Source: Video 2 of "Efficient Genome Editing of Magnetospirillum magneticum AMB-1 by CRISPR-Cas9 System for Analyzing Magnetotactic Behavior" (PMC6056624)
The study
The authors adapt CRISPR tools to the magnetotactic bacterium M. magneticum AMB-1, lower or delete the gene amb0994, which encodes a chemoreceptor-like protein, and test magnetosomes and swimming.

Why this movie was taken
It is part of the swimming tests in which the applied field is reversed. By file order the cells are the amb0994 knockdown strain (dCas9 plus a guide RNA against amb0994); the companion movie shows the control with dCas9 but no guide RNA. No strain label is visible in the two frames seen, so this is not certain. Live cells appear as bright short rods on dark grey; there is no fluorescent reporter. Single panel. Coloured lines are tracks of individual cells; the arrow marked B gives the field direction (arrows may be red or blue). The paper's field for this test is 1 mT, with the geomagnetic field unshielded. The companion movie used a 40× objective at 33 fps; the rate here is not stated and no clock is visible. Scale bar 10 µm.

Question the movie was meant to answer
How, if at all, do the cells' swimming paths respond to a reversal of the magnetic field, over what distance and how quickly?

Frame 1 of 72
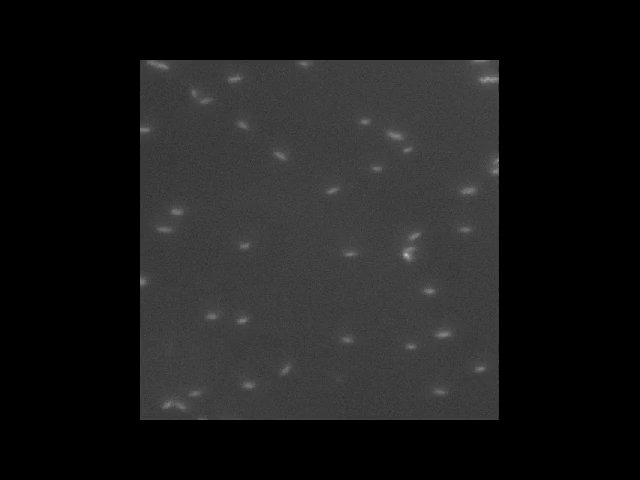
Each of these *Magnetospirillum magneticum* AMB-1 cells carries magnetosomes, membrane-bound magnetite crystals that filaments of the actin-like protein MamK help hold in a chain along the cell. The chain makes the cell a compass needle: a field twists the whole body into line, while a flagellum at each pole drives swimming along that axis, either way. Alignment is therefore passive, but the flagellar motors are open to control by chemoreceptor signalling. Amb0994 resembles a chemoreceptor and has been proposed to sense magnetic torque and pass that signal to the motors. If this is the knockdown strain, dCas9 is blocking amb0994 transcription, probably leaving some protein. Reversing the field asks whether swimmers simply get turned around in a U-shaped path, or also change how they swim.

Most cells already lie near one common axis, as expected if a field is holding their chains. With no arrow shown, its direction is unknown, and rods alone do not reveal polarity. Several scattered cells are tilted off the axis, perhaps through swimming wobble, weaker chains or surface contact, and a few touch in pairs or a small cluster, which could hinder turning. Without tracks yet, one frame cannot show which cells swim, or which way.

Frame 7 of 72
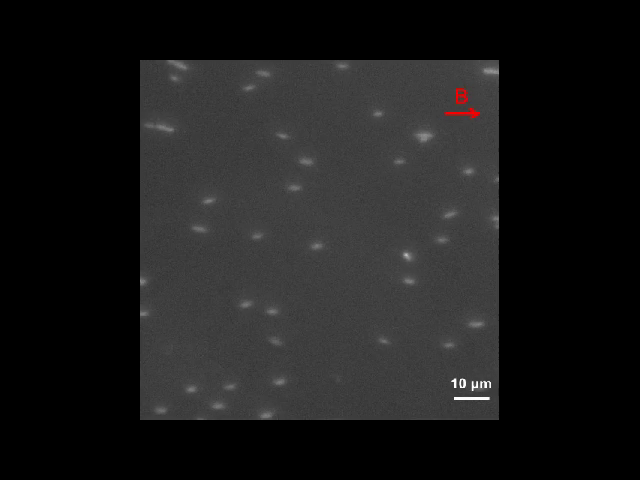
These cells are swimming nearly parallel to the applied field, with the flagella pushing along the axis set by the magnetosome chain. Most move in the marked field direction, many covering roughly 7–11 µm over these six frame steps, but several run against it, so the population mixes polarities or flagellar drive directions. The field fixes the axis, not one common heading.

A strongly tilted swimmer in the lower part of the field first advances slightly with the field, passes through a nearly perpendicular posture, then heads against it, tracing a smooth curve without an obvious stop. Its body rotates away from the field direction, so magnetic torque could drive this turn only if its chain points the other way. Circling beside a surface, as other flagellated bacteria do (PMC4438609), is another possibility. Near the upper edge, another steep cell straightens out, which torque could also produce.

The small cluster was mostly cells in transit: two swim away, leaving one bright cell in place, probably stuck to the surface.

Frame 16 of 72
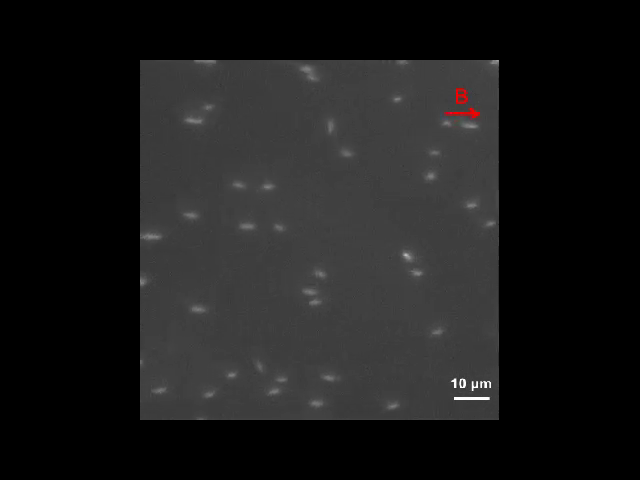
Magnetic torque can explain some turns here but not all. A central swimmer heading against the field steepens, passes through perpendicular and comes back along the field, tracing a U about 8 µm wide without a visible pause, as expected if its chain had been pointing the wrong way. The lower cell from the last interval, however, keeps turning in one sense: having come round to head against the field, it rotates on through perpendicular, so its path is closing into a loop about 10 µm across. Torque pulls a chain toward one heading only, so it cannot alone drive a full circle in a steady field. Circling near a surface with a weak chain is more likely. Near the top, a with-field swimmer swings out as it nears a neighbour, overlaps it around frames 11–13 and leaves crossing the field, so the encounter probably contributed.

One cell beside the stuck bright cell does something different: after swimming against the field it halts near frame 11 and backs up with its body staying nearly along the axis. That suggests flagellar motor reversal rather than magnetic rotation; AMB-1 is known to change swimming direction often (PMC7175107). Most other swimmers hold course; two pass closely in opposite directions without turning, so brief encounters need not derail them.

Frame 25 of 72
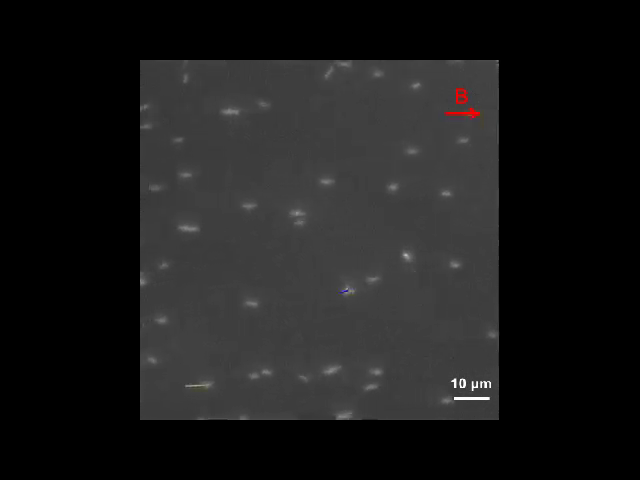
Magnetic torque and motors that keep running hold most swimmers on course, with or against an unchanged field. Cells moving with it mostly advance roughly 10–18 µm over these nine steps; fewer run against it. The lower cell closes its loop and now travels with the field, though a full circle is not what torque on its chain predicts.

Contact deflects another cell. The central swimmer that had just made a U meets two with-field cells around frames 21–23, tilts through perpendicular and passes between them, while those two continue with the field.

The steep swimmer near the top crosses the field for about 15 µm, staying nearly perpendicular, where torque on a chain is greatest, and only now leans back toward the field direction. It probably has a weak or missing chain, or touches a surface. Another steep cell enters from the upper edge, so a minority seems poorly aligned.

The cell that backed away from the stuck one continues about 11 µm with the field, so its reversal was sustained. Tracks begin on two with-field swimmers, giving their headings before any reversal.

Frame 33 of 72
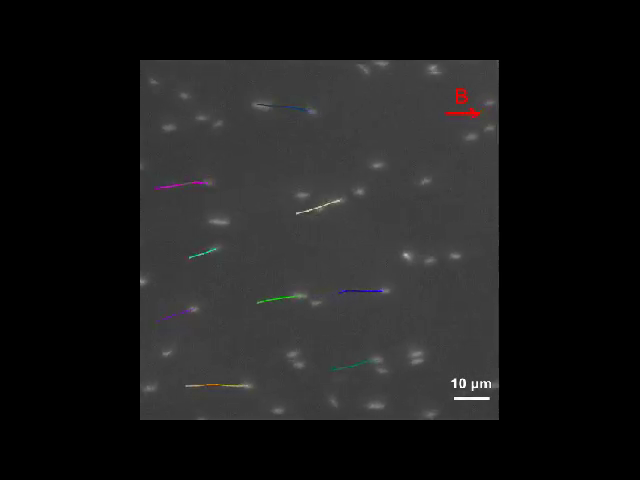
Flagella keep propelling most cells along a steady field, so this stretch still mainly records behaviour before any marked reversal. Nine tracked cells all head with the field, along smooth, gently curved paths, while untracked neighbours run against it; the tracks therefore sample only one heading. Most tracked cells seen at both ends advance about 11–14 µm over these eight steps. Two long, probably predivisional, cells cover only about 9 µm.

The cell that backed away from the stuck cell reverses again: near frame 29 it stops running with the field and retraces its path while its body stays near the axis. This points to a second flagellar motor reversal about 18 frames after its first, here without visible contact, so the motors can switch in a constant field. If this is the knockdown, reduced amb0994 has not abolished switching.

The central U-turner leaves its collision steeply tilted, then straightens while swimming about 7 µm against the field. A chain of fixed polarity cannot hold one body stably at both headings, so its chain is probably weak or its turns are not mainly magnetic. The looping cell also drifts off axis again, to more than 50°, in an unchanged field, which again suggests weak alignment.

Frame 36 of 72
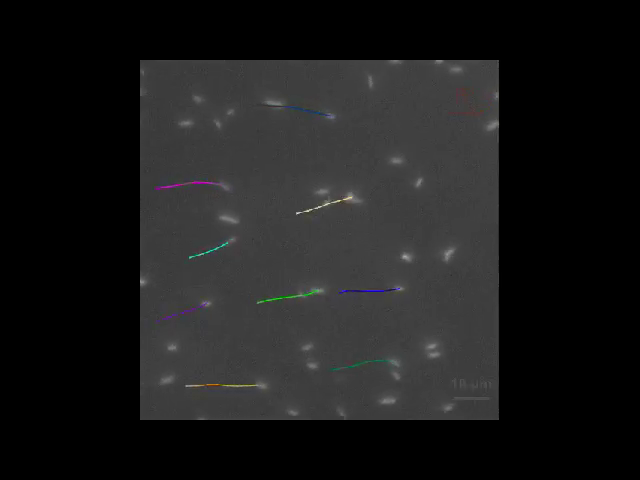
Magnetic torque seems to be starting to rotate many cells at once, and the likeliest cause is that the field has just reversed. The arrow fades together with the scale bar, so its loss alone does not time the switch; the cells are better evidence. Over the last two frames especially, a tracked swimmer and the long cell just beyond it swing off axis, another tracked cell and its neighbour tilt near the lower edge, and an untracked cell running against the old field steepens strongly. Two adjacent with-field swimmers veer in opposite senses, so this is not a common drift.

Propulsion continues: tracked cells still advance about 3–5 µm, and none visibly backs up. Bodies are therefore turning before paths bend back, as expected from passive rotation with the motors running. Several swimmers remain almost straight, probably because a nearly antiparallel chain initially feels little torque. The tilted pairs in contact are weaker evidence, since encounters can also deflect cells.

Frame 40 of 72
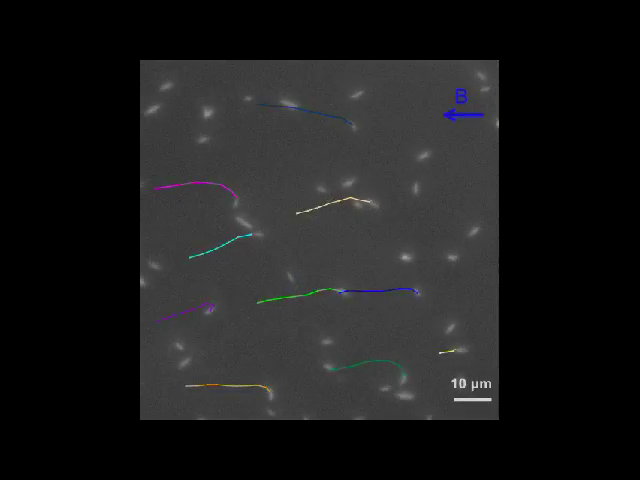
The field has now reversed, and magnetic torque is turning swimmers around while their flagella keep pushing. The new arrow points opposite to the earlier one, supporting the earlier reading that the tilts marked the reversal. Three tracked cells have reached roughly perpendicular after following smooth arcs, and a fourth has passed through it and started back along the new field in a hook only about 2 µm wide. None of these turning cells visibly stops or backs up, so passive rotation suffices without a motor switch.

Responses are uneven: two other tracked cells are only beginning to bend, while others still advance almost straight. Initial tilt, chain strength and cell length probably set this spread; the two long cells are tilted but still moving forward, as higher rotational drag would predict. The stuck cell scarcely rotates, presumably because adhesion resists the torque. If this is the knockdown, normal amb0994 levels are not required to begin turning, but comparing turn size and speed needs the control.

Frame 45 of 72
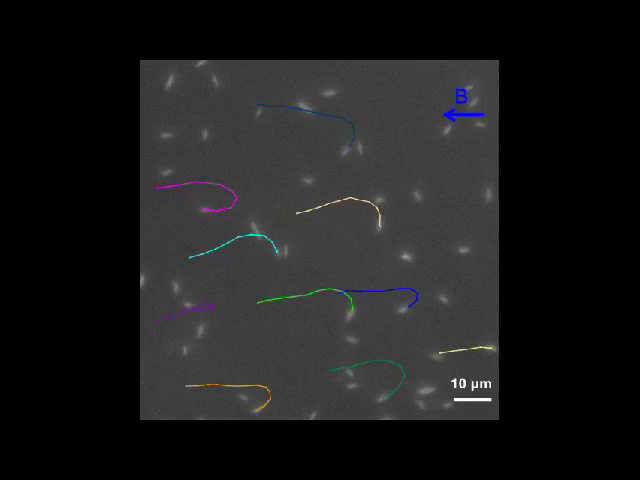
Magnetic torque has now carried most tracked swimmers through the half-turn, and because their flagella never stop pushing, each body rotation is drawn out as a U. Two cells already swim nearly along the new field, three more are angling back, and two are just past perpendicular. They keep moving through the bend without a visible pause or backing up, so each regains its old heading relative to the field, as expected if the chain flips and the motors hold direction.

Turn widths range from about 2 µm to 10 µm, which probably reflects differences in chain moment, speed and drag. One tracked cell is only now perpendicular, another is not quite there, and one swims about 8 µm almost straight to the edge, as a nearly antiparallel chain could. The long cells near two tracks still lag.

All the tracked turns share one sense, but an untracked cell rotates the opposite way through perpendicular, so initial tilt probably sets the side rather than a common sideways field.

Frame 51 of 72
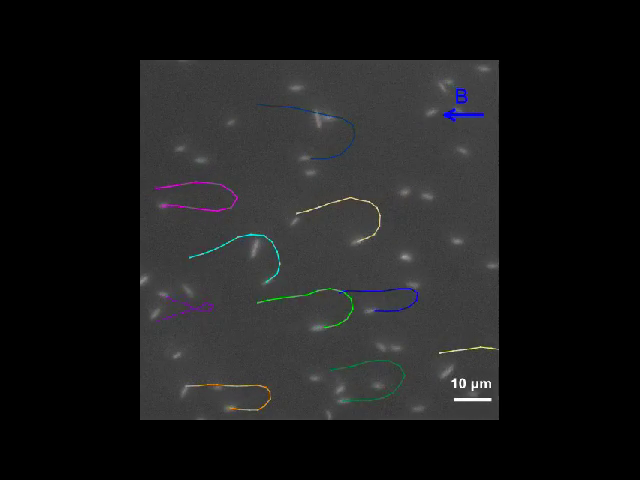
Most tracked cells have now completed the half-turn and settled into steady swimming along the new field: six of the nine still in view lie near the axis, while two arc in obliquely. Those already aligned cover about 9–12 µm over these six steps, close to their pre-reversal rate per frame, so the motors apparently keep their drive after the body flips.

Two cells finishing late stretch the range of turn widths to about 13 µm, as expected if their chains rotate them more slowly for the distance swum. The cell with the 2 µm hook crosses its own outbound path and leaves about 20° off axis. Inertia cannot explain this, because viscosity dominates at this scale; flagellar wobble or a nearby surface might.

Long cells finally yield: one reaches perpendicular and another passes it, but a third, still swimming against the field, is only about halfway there. Two untracked cells, including that third, curve opposite to the tracked turns, supporting initial tilt as the chooser of side.

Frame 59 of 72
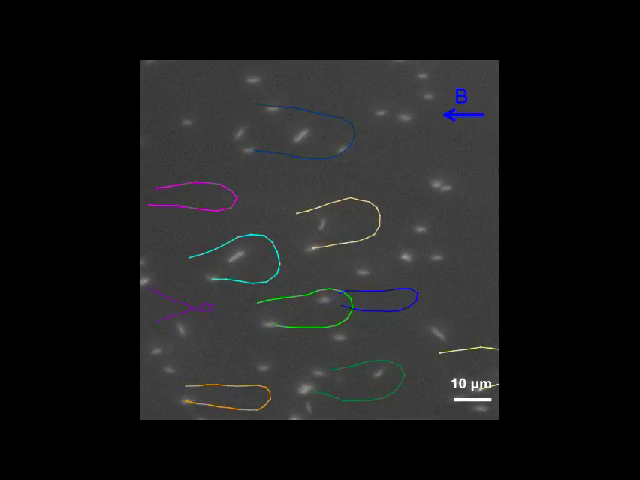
The reversed field now mainly keeps cells on course, and their flagella drive them steadily home: the seven tracked cells followed in view throughout cover about 10–14 µm in eight steps, close to their pre-reversal rate per frame. One of them overlaps a tilted neighbour from about frame 53, and the two travel on together. The two that were arcing in obliquely have straightened, and two have swum out of view. The cell that left almost straight re-enters about 9 µm to one side, so it must have turned out of sight. Its delay fits a nearly antiparallel chain that felt little torque at first.

The long cells are still rotating. Two are well past perpendicular but remain oblique, while the third passes through perpendicular and leans back along the field, on the opposite side from the tracked turns. Continued slow rotation without visible backing up favours torque against high drag over motor switching.

A few untracked cells still swim against the field, probably of opposite polarity. One of them instead tips sharply over frames 57–59, passing through perpendicular and beginning to lean back along the field in a tight bend, probably a late turn. Response times therefore span many frames. If amb0994 is depleted, its loss has not prevented turning.

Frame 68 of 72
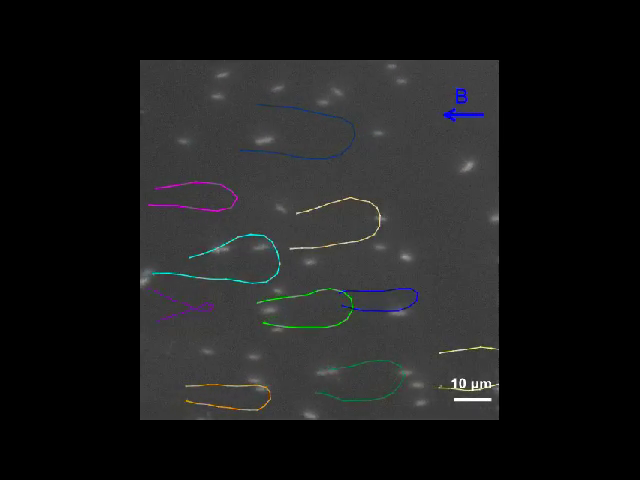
Torque has now brought the long cells round too: one swings from about 45° to nearly along the axis, and the one that turned on the opposite side also settles into with-field swimming. They cover about 10 µm, while another long cell straightens but advances only about 4 µm, so alignment does not guarantee strong propulsion. Tracked cells such as the widest U-turner keep going steadily, about 14–17 µm.

One tracked cell breaks the pattern. About 20 µm beyond its bend it stalls around frames 62–64, then backs up about 5–6 µm with its body near the axis. That is best explained by flagellar motor reversal, not magnetic turning. Its track stops before it backs up, so the tracks omit this switch, and the motors need hold direction only through the turn.

Elsewhere, the late-turning cell settles into with-field swimming after a bend only a few micrometres wide. Near the top, a steep cell meets a with-field neighbour around frames 62–63, then straightens and keeps going against the field. Two separate against-field cells close up and overlap, so they look like one bright, tilting body; that tilt is no evidence of a magnetic turn. If amb0994 is depleted, both turning and switching persist; any subtler effect needs the control.

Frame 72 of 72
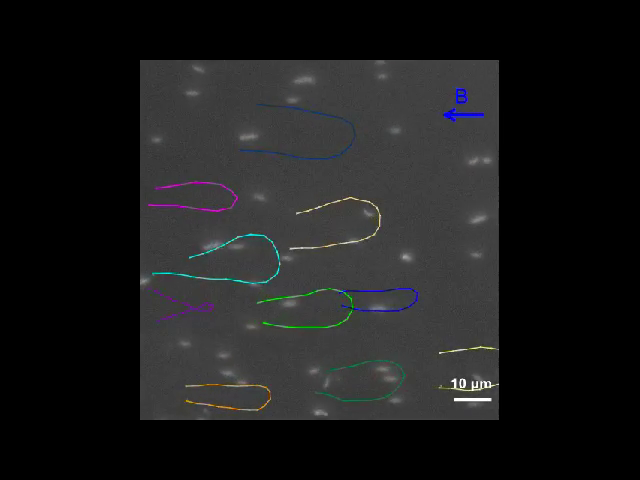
Magnetic alignment and steady flagellar drive still carry most cells with the new field, typically 5–8 µm over these four steps, while a few still swim against it. The tracked cell whose motors reversed keeps backing up against the field, about another 5 µm with its body near the axis, so its switch is sustained. Crowding can override alignment: two cells meet and overlap, then one continues with the field while the other, probably an against-field swimmer, swings to perpendicular within about two frames. That is much faster than the U-turns, so a collision or the partner's flow probably turned it. By the last frame it leans slightly past perpendicular, but the clip ends before torque settles it.

The bright against-field body straightens and separates again into the two cells that had met, so both keep their heading through a long contact.

Overall, reversal produced U-turns 2–13 µm wide, mostly complete about 15–18 frames after the first tilts, with long cells later. Passive torque explains them; any amb0994 effect requires the control and a known frame rate.

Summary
AMB-1 cells align because magnetic torque on the magnetosome chain twists the whole body toward the field, while flagella push along the body axis. Timing is in frames, since the rate is unknown. Through about frame 33, most cells swam near the field axis, mainly with the field and a few against it. A minority did not behave like simple compass needles: one swam a full loop about 10 µm across in frames 1–20, another crossed the field for about 15 µm, and a third made a U and then turned back after a collision. Weak chains, surfaces and contact probably explain these. Around frames 33–36 many bodies tilted, and by frame 40 the arrow had reversed. The motors kept running, so the turning cells traced arcs rather than spinning in place. Several tracked cells were perpendicular near frame 40, and six of the nine then in view were aligned by frame 51. Pre- and post-turn speeds per frame were similar. At least one against-field swimmer also rotated through perpendicular and ended against the new field, as opposite polarity predicts. Long, probably predivisional, cells lagged and aligned around frames 59–68. A stuck cell scarcely rotated, presumably because adhesion resisted torque. By frame 72 most cells swam steadily along the new field, although a few still opposed it.

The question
The movie clearly shows the path response: tracked cells make smooth U-turns, about 2–13 µm wide (median near 11 µm), without a visible stop or motor reversal during the turns. Frames 36–51 show this, and frames 51–72 show the return swimming. Most tracked turns finish about 15–18 frames after the first tilts. One cell turns out of view. The absolute time is unknown because the rate is not stated and the exact switch frame is not visible. Tracks sample only with-field swimmers. Passive torque suffices to explain the turns. The caption of Movie S2 names the amb0994 knockdown, so if this is that movie, depletion does not abolish turning. In the companion control, tracked turns are wider, about 15–20 µm, although cells advance no faster per frame (median about 1.1 against 1.4 µm here). The control population also remains less aligned about 28 frames after its first tilts, whereas these cells recover in about 18. Knockdown cells therefore seem to turn more tightly and, if the frame rates match, sooner. One proposal is that Amb0994 reports torque and slows or stops the flagella (PMC7175107). One movie each, selected tracks and unmeasured chain strength leave the cause open.

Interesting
1. Long cells turn later. Rotational drag rises steeply with length, probably faster than the chain's moment. Timing is clear in a few cells; the cause is moderately likely. Measure length and turn time in many cells, then chain size by electron microscopy.

2. Some cells back up with bodies near the axis in a steady field. One reverses twice, near frames 11 and 29; an untracked cell near the stuck one does so near frame 48, and a tracked cell near frame 63. Flagellar motor switching is likely, and normal amb0994 levels, if depleted here, are not essential for it. Label the flagella and compare switching rates across control, knockdown, deletion and chemotaxis-signalling mutants, with and without reversal.

3. All tracked turns bend to the same side, yet some untracked cells rotate oppositely, and most tracked turns in the control bend to the other side. Initial tilt probably chooses the side, but the unshielded geomagnetic field or a nearby surface could bias it differently in each recording. Opposite polarity alone would not change the sense of rotation under a shared sideways field. Confidence is low, since tracking was selective. Track every cell while cancelling or reversing the sideways field and varying depth.

